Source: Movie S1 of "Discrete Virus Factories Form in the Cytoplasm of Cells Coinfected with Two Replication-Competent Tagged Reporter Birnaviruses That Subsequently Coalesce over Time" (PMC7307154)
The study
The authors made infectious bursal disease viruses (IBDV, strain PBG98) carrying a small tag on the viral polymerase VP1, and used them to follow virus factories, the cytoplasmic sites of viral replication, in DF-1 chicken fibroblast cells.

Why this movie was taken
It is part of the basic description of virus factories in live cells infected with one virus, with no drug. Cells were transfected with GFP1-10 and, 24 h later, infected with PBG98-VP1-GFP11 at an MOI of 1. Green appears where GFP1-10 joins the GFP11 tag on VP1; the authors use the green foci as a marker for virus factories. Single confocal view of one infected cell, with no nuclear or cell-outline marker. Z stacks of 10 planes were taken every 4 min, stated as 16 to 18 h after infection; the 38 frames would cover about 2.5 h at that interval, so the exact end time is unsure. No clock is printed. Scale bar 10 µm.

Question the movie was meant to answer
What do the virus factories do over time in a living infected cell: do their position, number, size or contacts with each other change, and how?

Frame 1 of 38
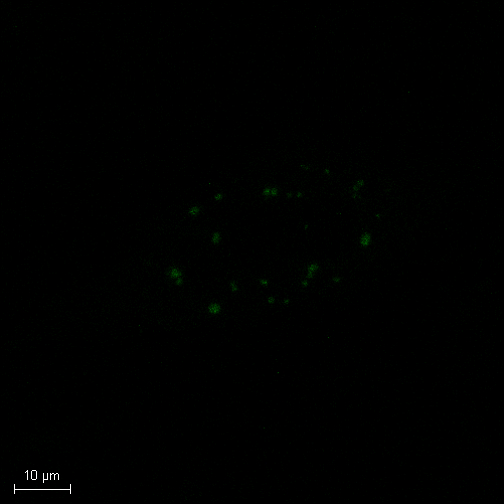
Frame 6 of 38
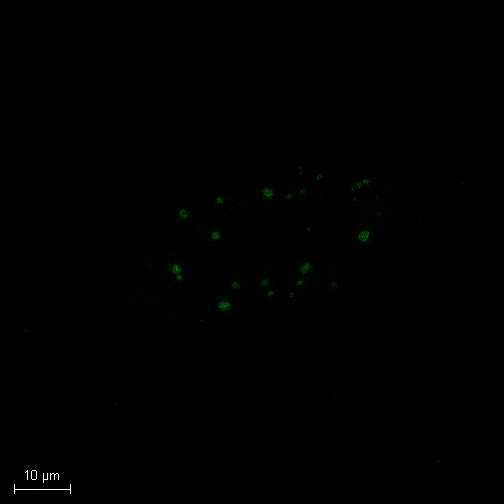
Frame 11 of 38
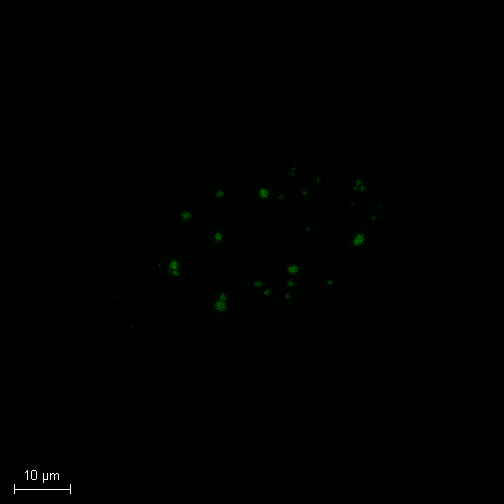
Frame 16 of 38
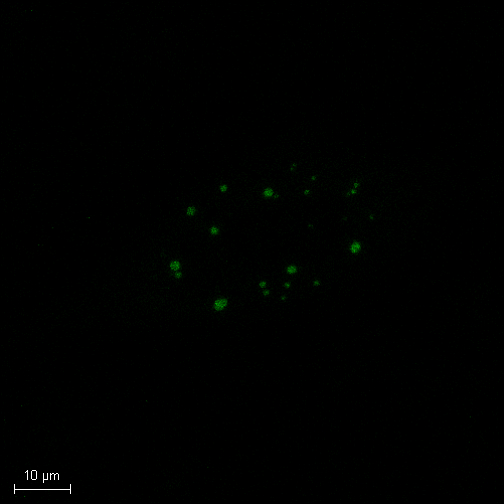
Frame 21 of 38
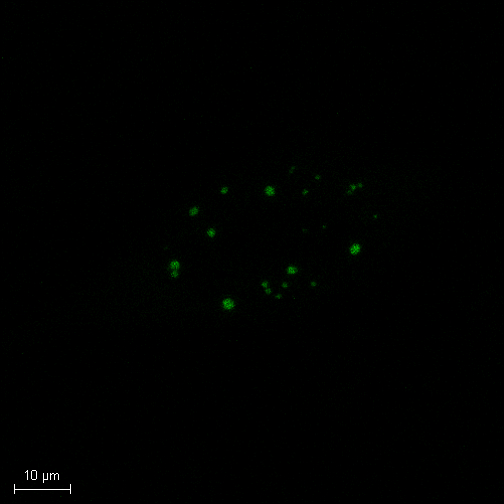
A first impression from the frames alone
Factories on one side of the presumed nucleus converge, and four fusions or contacts happen inside that shrinking arc. Seen: the large lower-left factory moves about 5 µm rightward, while the large right-side factory moves about 6 µm inward and downward. The distance between them falls from roughly 29 to 19 µm. The factory on the nucleus's lower right side also moves about 2.5 µm leftward. Both small-pair fusions and the late docking occur in this arc. Meanwhile the gap from the left-flank pair to the lower-left factory widens from about 9.5 to 14 µm, and the large factory above the nucleus barely moves. Whole-cell drift or simple rotation does not fit opposite movements. The notes treated these tracks singly. Inference: a local convergence, perhaps toward a microtubule-organizing centre, or cytoplasm reshaped by a moving nucleus, may set which factories meet. Fusion frequency would then depend on host geometry, not random encounters.

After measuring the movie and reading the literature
Virus factories draw together beside one nucleus
In one infected cell, virus factories below the nucleus drew together over the movie; this slow convergence fits one late contact between factories, but it leaves most of the approach in three nearby mergers unexplained, and its cause is untested.

What could not be tested comes first. No marker shows centrosome, microtubules or actin, the movie is a projection, and there is one cell per condition. The cause of the movement, and any effect on fusion frequency, stay open.

The movement itself is real in this one cell. The lower-left and right-side large factories approach from 29.5 to 18.8 µm, and five of five full-length lower-arc tracks follow a near-linear contraction. Opposed directions exclude drift and rotation. The statistics are moderate: p 0.0003 for the arc chosen after looking, 0.004 for the best of all pairs, but 0.06 when every ring window is searched. Without the two end factories the contraction nearly stops in the last third. The upper side also contracts, mostly after frame 13, so 'one side' is not secure.

The presumed nucleus is visible as a dark oval in pooled dim GFP, and shifts about 2.1 µm left. It may carry the lower-right factory and part of the right factory, but two other arc factories move the opposite way.

Does convergence set who meets? In three of four arc events, mostly not. The movement of the other arc factories predicts at most 0.1, 0.1 and 1.1 µm of closures of 1.20, 2.22 and 3.70 µm; including the large partner raises the first to 0.63. The lower-left merger was nearly complete by frame 12, when the arc had shortened by only 2.3 µm. The fourth event goes the other way: 4.97 of 5.89 µm of the late docking came from the right factory's own inward motion. So the idea survives for one event of four. At least two further approaches, both at the top factory, occurred outside the arc.

In the other movies, the same one-arc convergence was seen in 0 of 3. Weaker whole-field contraction occurred in 2 of 3, including the nocodazole cell, and not in the swelling cytochalasin cell. This speaks weakly against an organizing-centre pull.

Fig 5A boxes this arc and shows three of the mergers; Figs 2, 4, 6 and 7 and the supplement do not show a convergence field. Inward movement with fusion is known for rotavirus and Zika virus. What is new is small: a one-cell measurement in a birnavirus, compared with fusions event by event. Many cells with nuclear, centrosome and actin markers would decide.

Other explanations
1. Chance movement of a few factories in a confined cell, chosen afterwards (about 27%). For: scan p 0.06; affine p 0.44 and 0.20; diffusive lower-left track. Against: best-pair p 0.004; near-linear pattern in 5 of 5 tracks.
2. Collection along microtubules to an organizing centre (about 8%). For: right factory MSD exponent 1.5; paper's microtubule dependence of coalescence. Against: two left-flank factories move away; net contraction persists in the 1 nocodazole cell. No centrosome marker, so untested.
3. Nuclear displacement alone (about 7%). For: 2.1 µm shift. Against: two arc factories move the other way.
4. Drift, rotation or projection (about 3%). Against: opposed movements; translation fits 0%. Depth is not recoverable.
For fusion: short-range encounters between neighbours. For: 3 of 4 arc events and contacts outside the arc. Against: the late docking, and general closure of 10 of 13 near pairs.

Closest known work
Nearest: PMC3479128 (opened), rotavirus viroplasms move towards the nucleus and fuse, microtubule-dependent. Same: collective inward movement with fusion. Differs: perinuclear condensation in many cells, no arc field.
PMC7307154 (opened): source, same cell and fusions, no convergence measurement.
PMC10754076 (opened): Zika compartments merge and converge, independent of microtubules and actin; ER-based.
PMC10939199 (opened): vesicular stomatitis virus inclusions carried by moving actin-containing traps; nearest to passive carriage, much shorter time scale.
PMC10218678 (opened): birnavirus factory review; active or passive movement proposed, no field.
PMC6964908 (opened): vaccinia factory collisions, no geometry test. PMC8699624 (opened): Zika viroplasm and organizing centres. PMC12413085 (search result only): reovirus factories migrate inward.
Left as new: a measured one-cell contraction of birnavirus factories along an arc, compared event by event with fusions.

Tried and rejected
Drift, rigid rotation and one affine strain (p 0.995, 0.73, 0.44). Coupled speeds of the two large factories (-0.35). A first nuclear threshold leaked and was replaced by half-maximum edges. A first tracker confused merging partners and was replaced. My earlier statement that convergence explains only 3-19% of all four closures was withdrawn: excluding the right factory hid its own contribution to the docking. My earlier statement that contraction holds in every third without the end factories was also withdrawn.

